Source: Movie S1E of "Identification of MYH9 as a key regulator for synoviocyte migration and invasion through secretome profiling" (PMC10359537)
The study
The authors profile proteins secreted by fibroblast-like synoviocytes from patients with rheumatoid arthritis (RA-FLSs), then test what one of them, non-muscle myosin heavy chain 9 (MYH9), does in these cells, using siRNA and blebbistatin, an inhibitor of non-muscle myosin II.

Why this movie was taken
It is the vehicle (DMSO) control for the blebbistatin wound movies (0.5 and 1 µM). Cultured human RA-FLSs were wounded with a pipette tip, given medium with vehicle only, and filmed live for about 16 h. Single panel, phase contrast, no fluorescent marker. The yellow clock at top right reads hours:minutes:seconds, from 0:10:55 to 16:31:03, about 10 min per frame. The red border and the file-path text at top left are not part of the sample. No scale bar is given.

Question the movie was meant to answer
Without inhibitor, what do RA-FLSs around a scratch wound do over about 16 h, and how does the wound area change, if at all?

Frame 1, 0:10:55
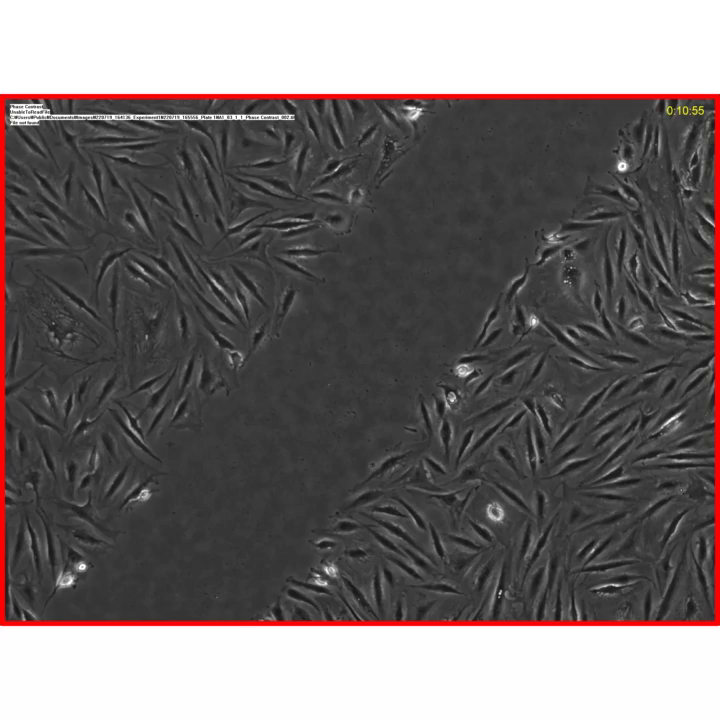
These are human RA synovial fibroblasts, the joint-lining cells that in rheumatoid arthritis become invasive and help erode cartilage and bone. In culture they are mesenchymal, linked only loosely to their neighbours, so a wound is normally filled by cells crawling in largely as individuals rather than as a tight epithelial sheet. From other work, a crawling fibroblast pushes its front forward by actin polymerisation, grips the substrate through integrin adhesions, and uses non-muscle myosin II to mature those adhesions, maintain polarity and pull in its rear. MYH9 is the heavy chain of the IIA isoform. Because this well received only DMSO, myosin II should be uninhibited, and the movie sets the baseline for the blebbistatin wells.

About 11 minutes into the recording, the wound is still open: a cell-free band separates two dense populations of spindle-shaped fibroblasts, aligned locally in patches, with a few much larger, flatter, granular cells among them. The margins are ragged, and most edge cells have not yet sent broad protrusions into the gap or turned consistently toward it. Several rounded, phase-bright cells sit along the margins, probably injured or partly detached by the tip. A similar round cell deeper in the population could be dividing or dying; one frame cannot tell.

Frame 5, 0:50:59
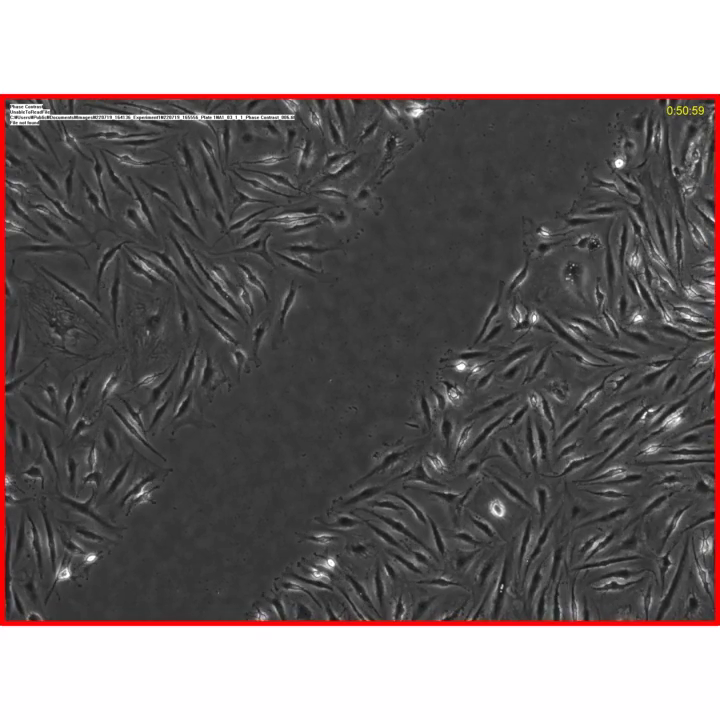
The edge cells are starting to explore the gap, while scattered cells behind them draw up and thicken. Along both margins, fibroblasts put out short fans with dark, ruffled tips, consistent with actin-driven lamellipodia testing the bare substrate. Most cell bodies have hardly moved, and the wound has narrowed by only about a tenth: protrusion has begun ahead of sustained crawling.

The larger change lies within the populations, where scattered spindle cells have become progressively phase-bright, mostly in the last 20 minutes, as their bodies draw up into narrower, taller shapes while staying attached by thin processes. Dark, flat neighbours persist beside them, so focus drift alone is unlikely. Rho-kinase and myosin II contraction is a plausible cause, perhaps triggered by the medium change, temperature or wounding, but early damage would look similar; recovery or loss will decide. The round cell deep in the population has neither divided nor respread in 40 minutes, which leaves its fate open.

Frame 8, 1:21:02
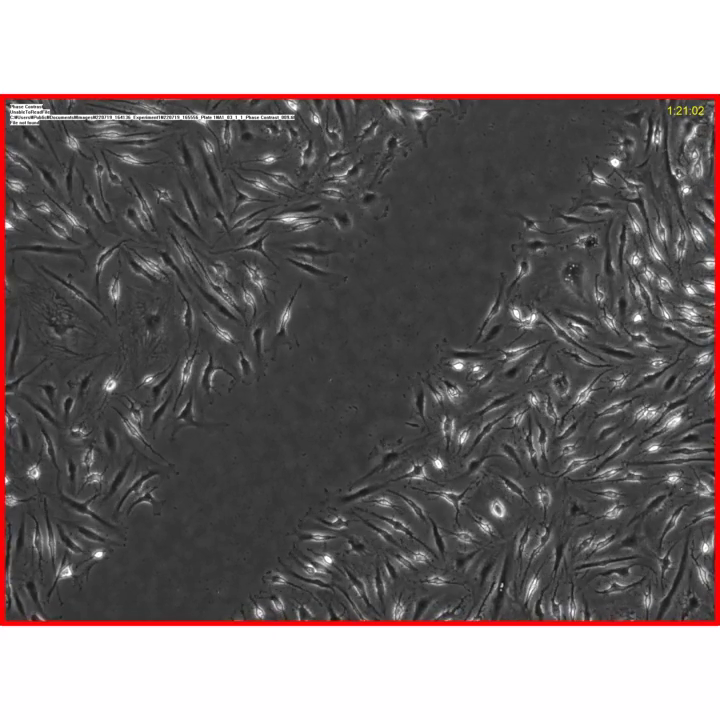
The retraction is now spreading through most of both populations, yet the wound keeps narrowing slowly as its edge cells reach in. Cell after cell has drawn its body into a bright, raised spindle over these 30 minutes, leaving thin, often branched processes where broader cytoplasm had been spread. The tips probably stay anchored by adhesions as the body pulls in. The large, flat cells remain spread, so the response is not uniform.

Contraction is still plausible, but branched tails also form in fibroblasts when Rho–myosin tension falls, including under blebbistatin, so shape alone cannot tell the two apart or confirm the vehicle assignment. No widespread detachment or blebbing is visible, which argues against mass death so far.

At the margins, some cells extend thin processes or small curved fans while others have drawn in, and few bodies advance. These reaches still add up: about 15 to 20% of the original gap now has cells in it or close by. The deep round cell is unchanged after 70 minutes, making normal mitosis less likely.

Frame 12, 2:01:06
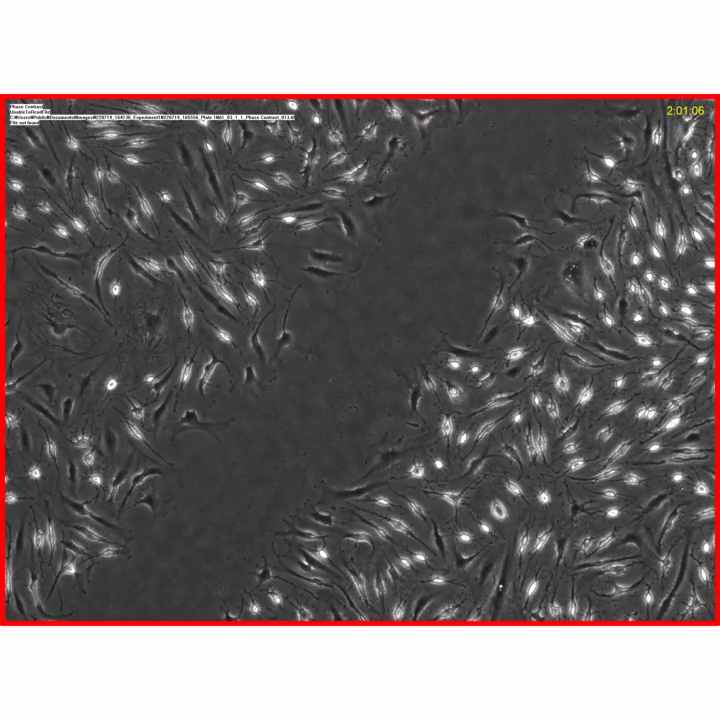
The two parts of the culture are now diverging: cells inside the populations keep drawing in, while several at the wound edge stay flat and begin to move. Over these 40 minutes many interior bodies have gradually shortened into compact, phase-bright spindles or stars, most densely on the side with the tightest packing. Their fine, branched processes persist, so they remain attached, and I see no widespread blebbing or loss.

At the edge, some fibroblasts push curved, dark fans into the gap, and a few bodies follow. One has shifted its body toward its leading end, leaving a long, thin tail: its front is advancing faster than its rear releases. Slow tail release is typical of fibroblasts, but also of low myosin II activity, so it does not settle the cause. Free substrate probably favours Rac-driven spreading in these edge cells.

Both margins have moved in, and the wound has lost about a quarter of its width since the start, so closure is under way while the interior is still retracting. The deep round cell is still unchanged at 110 minutes, making normal mitosis unlikely.

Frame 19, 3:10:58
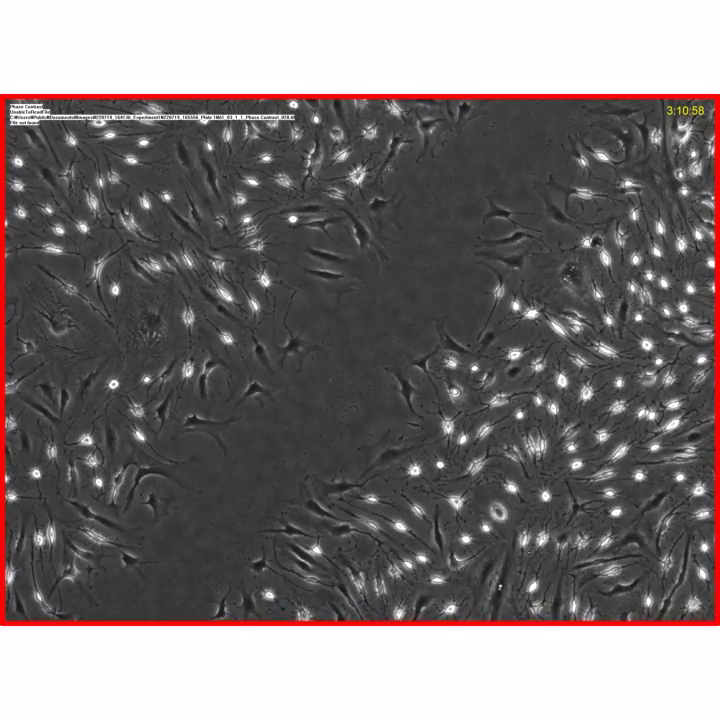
The edge fibroblasts are now turning exploration into slow migration, while the interior cells stay drawn up. Along both margins over these 70 minutes, several flat cells shift their bodies toward the gap, mostly by less than a cell length, and spread beyond them. These small steps add up: the wound has lost another fifth or so of its original width and is now a little over half as wide as at the start. The cells advance singly or in loose groups, as expected of weakly coupled mesenchymal cells. Some have become triangular or star-shaped, with two or more fans or processes pointing different ways. Competing fronts would slow net travel. Such shapes suggest polarity is not yet settled, but reduced myosin II tension could produce them too.

Behind them, more bodies shrink to compact, phase-bright spots that barely move and remain anchored by fine processes. With no clear respreading after more than two hours, a brief contraction triggered by wounding or medium change looks less likely; sustained contraction, weakened spreading and stress remain possible. I see no widespread detachment. The deep round cell is still unchanged after three hours; that rules out a normal mitosis, but an arrested, damaged or merely unspread cell would look the same.

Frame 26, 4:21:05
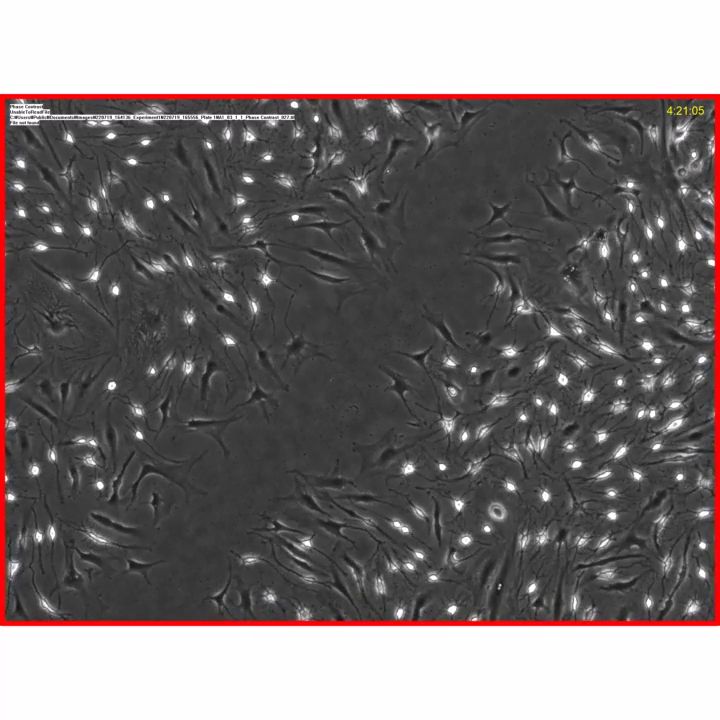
The retraction has largely stopped spreading, a few fibroblasts near the wound are flattening again, and the first cells divide. On the sparser stretch of the dense side's margin, some bodies that were phase-bright at three hours are now dark and star-shaped or elongated, suggesting renewed adhesion and spreading. Most deeper cells remain compact and anchored, so recovery is local. Neighbours pulling free could be giving these cells room, or free substrate could favour Rac-driven protrusion; the movie does not separate these.

Within the drawn-up populations, one cell on each side rounds fully, becomes a close pair within a frame, at about 3:51 and 4:01, and its two halves then move apart. So some bright bodies are mitotic, and neither the stress nor any contraction blocks cytokinesis.

At both margins, several cells have lengthened across the wound's edge and some bodies have followed; about a dozen now lie well inside the original gap, against a handful at 3:11. One has drawn into a four-pointed star, with opposing processes that probably leave it without a dominant front. The wound is now about half its starting width. Division and the lack of widespread detachment weaken general toxicity as an explanation, but not sustained stress or altered myosin tension. The deep round cell is unchanged.

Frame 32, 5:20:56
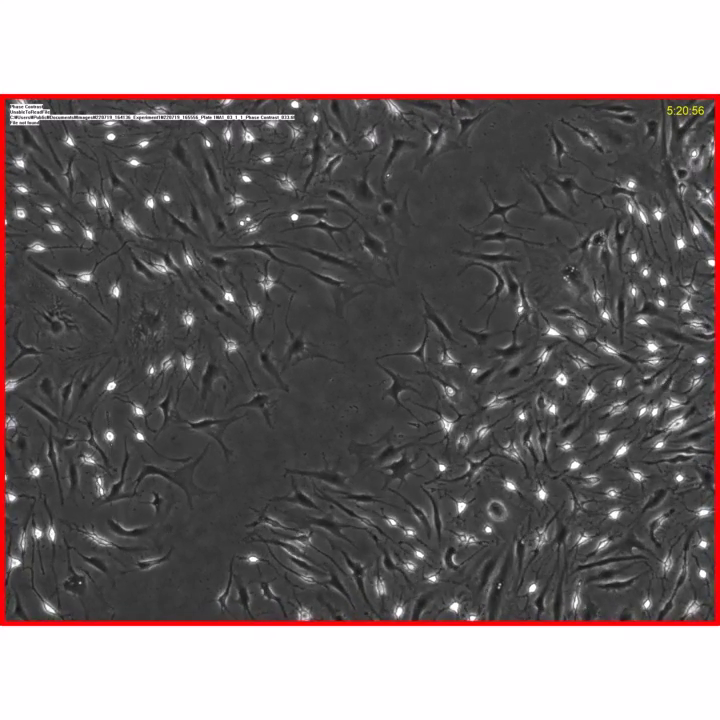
Recovery is now spreading from the wound edge into the populations: fibroblasts that had drawn up are flattening again, while the edge cells lengthen and creep inward. On the dense side, one compact, phase-bright cell near the margin has opened into a dark, many-armed star, and several deeper bodies have dimmed and lengthened over the hour. Many others remain compact. This gradual, cell-by-cell reversal suggests that adhesion and actin-driven spreading are being rebuilt, and it favours a slowly reversible stress or contraction over lasting damage. At least three more cells behind the margins complete mitosis in this hour, each a round body that splits within about 10 minutes into two separating daughters, so division goes on before most neighbours have respread.

At both margins, cells extend long processes into the gap. One has bowed into a crescent, its concave edge probably under tension between two adhesion sites, which would fit active myosin II but does not prove it. Closure is slower than in the first three hours, but the open band is now somewhat under half its starting width.

One star-shaped cell near the sparser margin has collapsed into a dark, granular body and may be dying. The deep round cell is still round, though its halo has faded.

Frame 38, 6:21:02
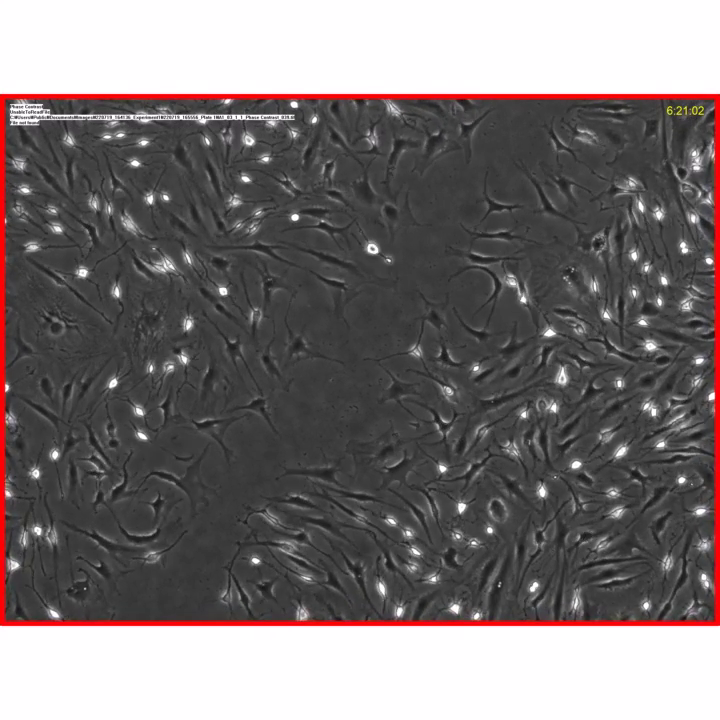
Recovery has now spread deep into the dense population: many fibroblasts that were compact and phase-bright an hour ago have flattened into dark spindles lying alongside one another, while others stay drawn up. The reversal builds steadily over the hour, as expected if cells are rebuilding adhesions and spreading with actin. Deep cells respread without open substrate beside them, so free space is not required; a shared stress that is wearing off fits better. Division is picking up at the same time: about six cells behind the margins go from round to paired in this hour, and one pair's daughters flatten within some 20 to 30 minutes.

At the margins, cells mostly lengthen, and the wound narrows a little further, to between a third and a half of its original width. The crescent cell has bowed further, its concave side facing the gap, probably with its ends anchored. No division has yet been visible at the wound edge, so the closure so far reflects cells advancing and extending.

One flat edge cell on the opposite margin rounded abruptly within about 10 to 20 minutes, keeping a thin process attached. That speed suggests mitotic rounding, but sudden retraction is possible until it divides or respreads. The deep round cell has become oval and lost its bright halo, so it is probably flattening.

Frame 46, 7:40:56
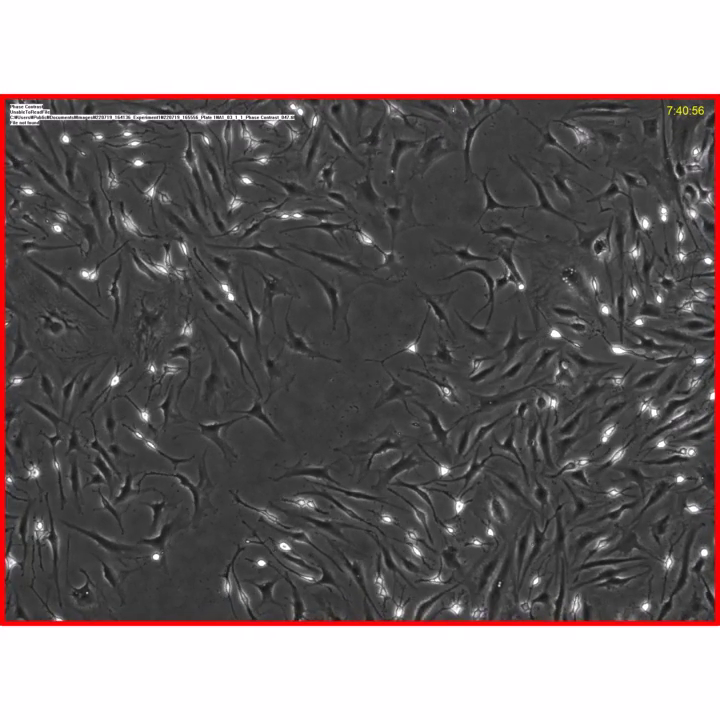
Division is now frequent and has reached the wound edge. The edge cell that rounded abruptly was in mitosis: about 40 minutes after rounding it became a close pair, and the daughters then separated along the line of the process it had kept. One is flattening at the gap while the other is still a bright spindle. Roughly fifteen cells elsewhere in the populations follow the same sequence from round to paired to separating in these 80 minutes, about twice the pace of the previous hour, so many bright bodies are mitotic rather than stressed. Functional cytokinesis fits active myosin II, though partial inhibition is not excluded.

Respreading continues, with more dark spindles filling in on both sides. In the dense population, however, one elongated cell drew up into a bright body within about 20 minutes, opening a clear space beside it. That suggests contraction or adhesion release, so recovery is not uniform.

Edge cells lengthen into the gap and several span wide concave arcs, probably anchored at their tips. Single cells and their arms now interrupt the open band in places, leaving patches of bare substrate between them. New daughters add cells locally without yet filling the wound.

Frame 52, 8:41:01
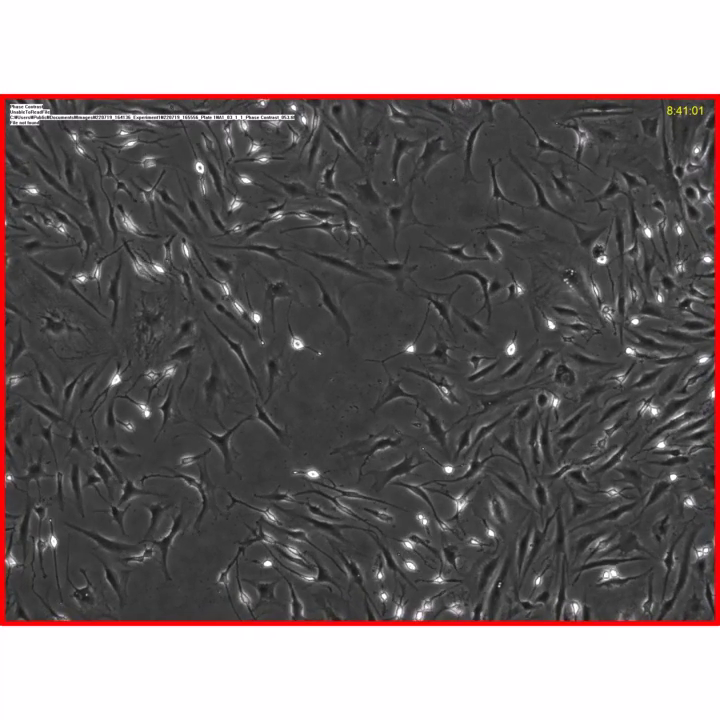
Division is now competing with wound closure at the margins, while recovery continues behind them. Three well-spread fibroblasts at or near the edge, one on the sparser side and two on the dense side, pull in and become compact, phase-bright bodies over about 20 to 30 minutes, two keeping thin processes. Because flat, recovered cells do this singly while neighbours stay spread, mitotic entry is more likely than renewed stress, but none has yet divided, so contraction remains possible. Two of them give up the substrate they had spanned, so the wound locally reopens a little.

A round cell near the sparser margin does complete the sequence, becoming a pair whose daughters then separate and flatten, and about ten more cells pair across both populations in this hour. The bright daughter from the earlier edge division also respreads, which fits adhesion being rebuilt after cytokinesis.

In the dense population, several bright spindles darken and lengthen, though others stay compact. Net closure is small this hour: edge cells hold long, branched shapes with little forward movement.

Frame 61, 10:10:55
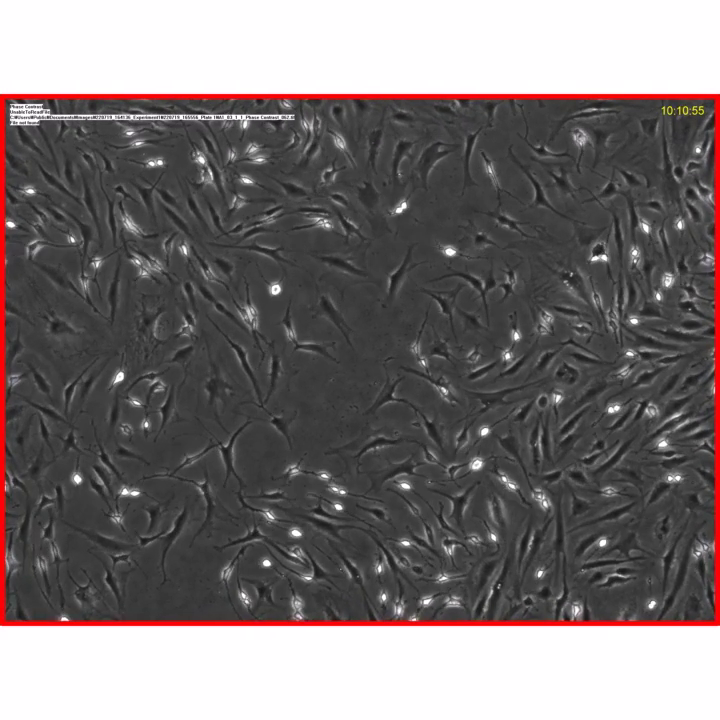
Cell division now dominates the culture's behaviour, and it settles what the drawn-up edge cells were doing. Those I left undecided between mitosis and contraction do divide: near both margins, compact bright cells become pairs within about 30 minutes, and their daughters then separate and begin to flatten. The cleavages I can follow all finish, so cytokinesis, which normally depends on myosin II, is working, although mild inhibition might still permit that.

More fibroblasts follow. At least twenty cells become pairs in these 90 minutes across both populations, the fastest pace so far, while flat cells nearby and at the wound edge newly round up. The dark, granular cell I thought might be dying has neither rounded nor detached in almost five hours; it stays flat and anchored, so death now looks less likely. The pace of division has climbed steadily as cells recovered, which would fit mitotic entry being held back by the earlier stress, or a response to fresh medium; both are guesses, since some cells divided while most neighbours were still drawn up.

Some daughters elongate into the gap, yet rounding neighbours give up ground. Patches of bare substrate remain, with little net closure.

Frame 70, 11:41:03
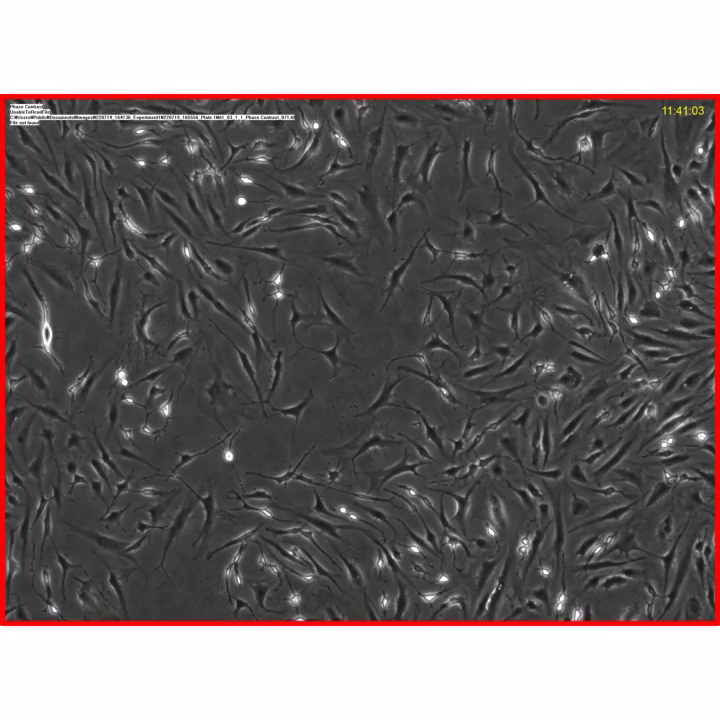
Division continues at its high pace, but respreading now keeps up with it, as many daughters become adherent fibroblasts again. More than twenty cells become pairs in these 90 minutes, about as many as in the previous 90. Around both margins, bright cells split within about 20 to 30 minutes, and most daughters flatten within roughly another 30 to 60 minutes, which leaves somewhat fewer phase-bright bodies than before. One edge pair has separated but stays bright, with only short processes, so the pace of adhesion recovery varies.

A branched edge cell that spanned a wide arc draws in over about 30 minutes to a round body on thin processes, probably entering mitosis and giving up its foothold. Deeper in, one large, flat cell collapses into a long, bright spindle within 20 minutes, baring substrate around it. This could be actomyosin contraction, adhesion release or early mitotic rounding.

Some daughters and a lengthening spindle now reach across the narrower part of the wound. Cells cover about a third of the central strip, up from about a quarter, and no continuous open band remains, though the wider part keeps large bare patches. Here, spreading and new cells contribute more than directed travel.

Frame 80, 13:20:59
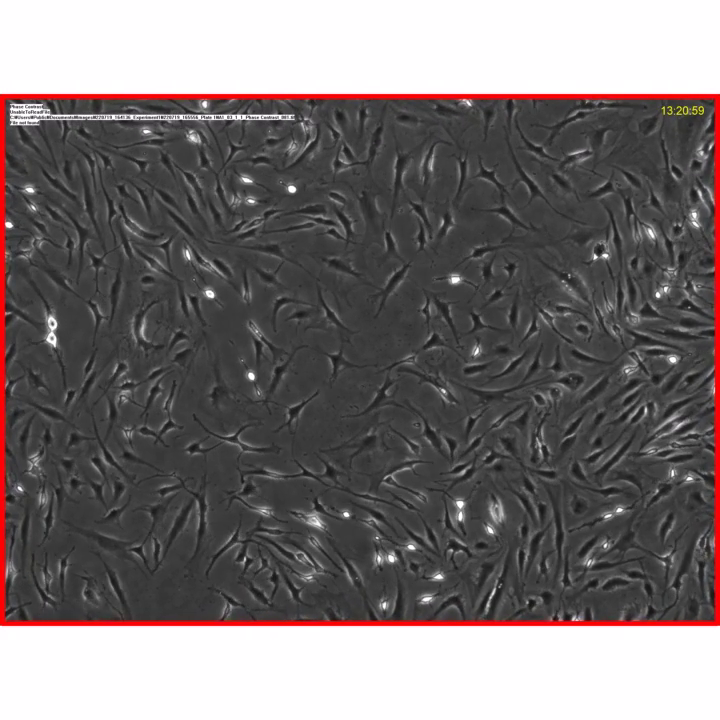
Division is slowing, and fast respreading of the daughters is now helping to fill the gap. About ten cells pair in these 100 minutes, less than half the earlier pace. The large, flat cell whose collapse I left open was entering mitosis: its bright spindle rounded up over about 30 to 50 minutes, became a pair about 20 minutes later, and the daughters are now drawing apart while still bright. Its slow rounding probably reflects how much adhesion a large cell must dismantle.

The round edge cell moved faster, splitting within 20 minutes and starting to flatten 10 minutes later. Broad, branched arms now spread where it divided, reaching along and into the gap. The edge pair that had stayed bright has also largely flattened, so its respreading was delayed, not blocked.

On both sides of the wound, a few other spindles newly draw up into bright bodies on thin processes, probably entering mitosis and yielding some ground. Arms from the two margins now nearly meet in places. Bare substrate remains between them, but few broad cell-free patches are left; the gain since 11:41 comes mainly from spreading.

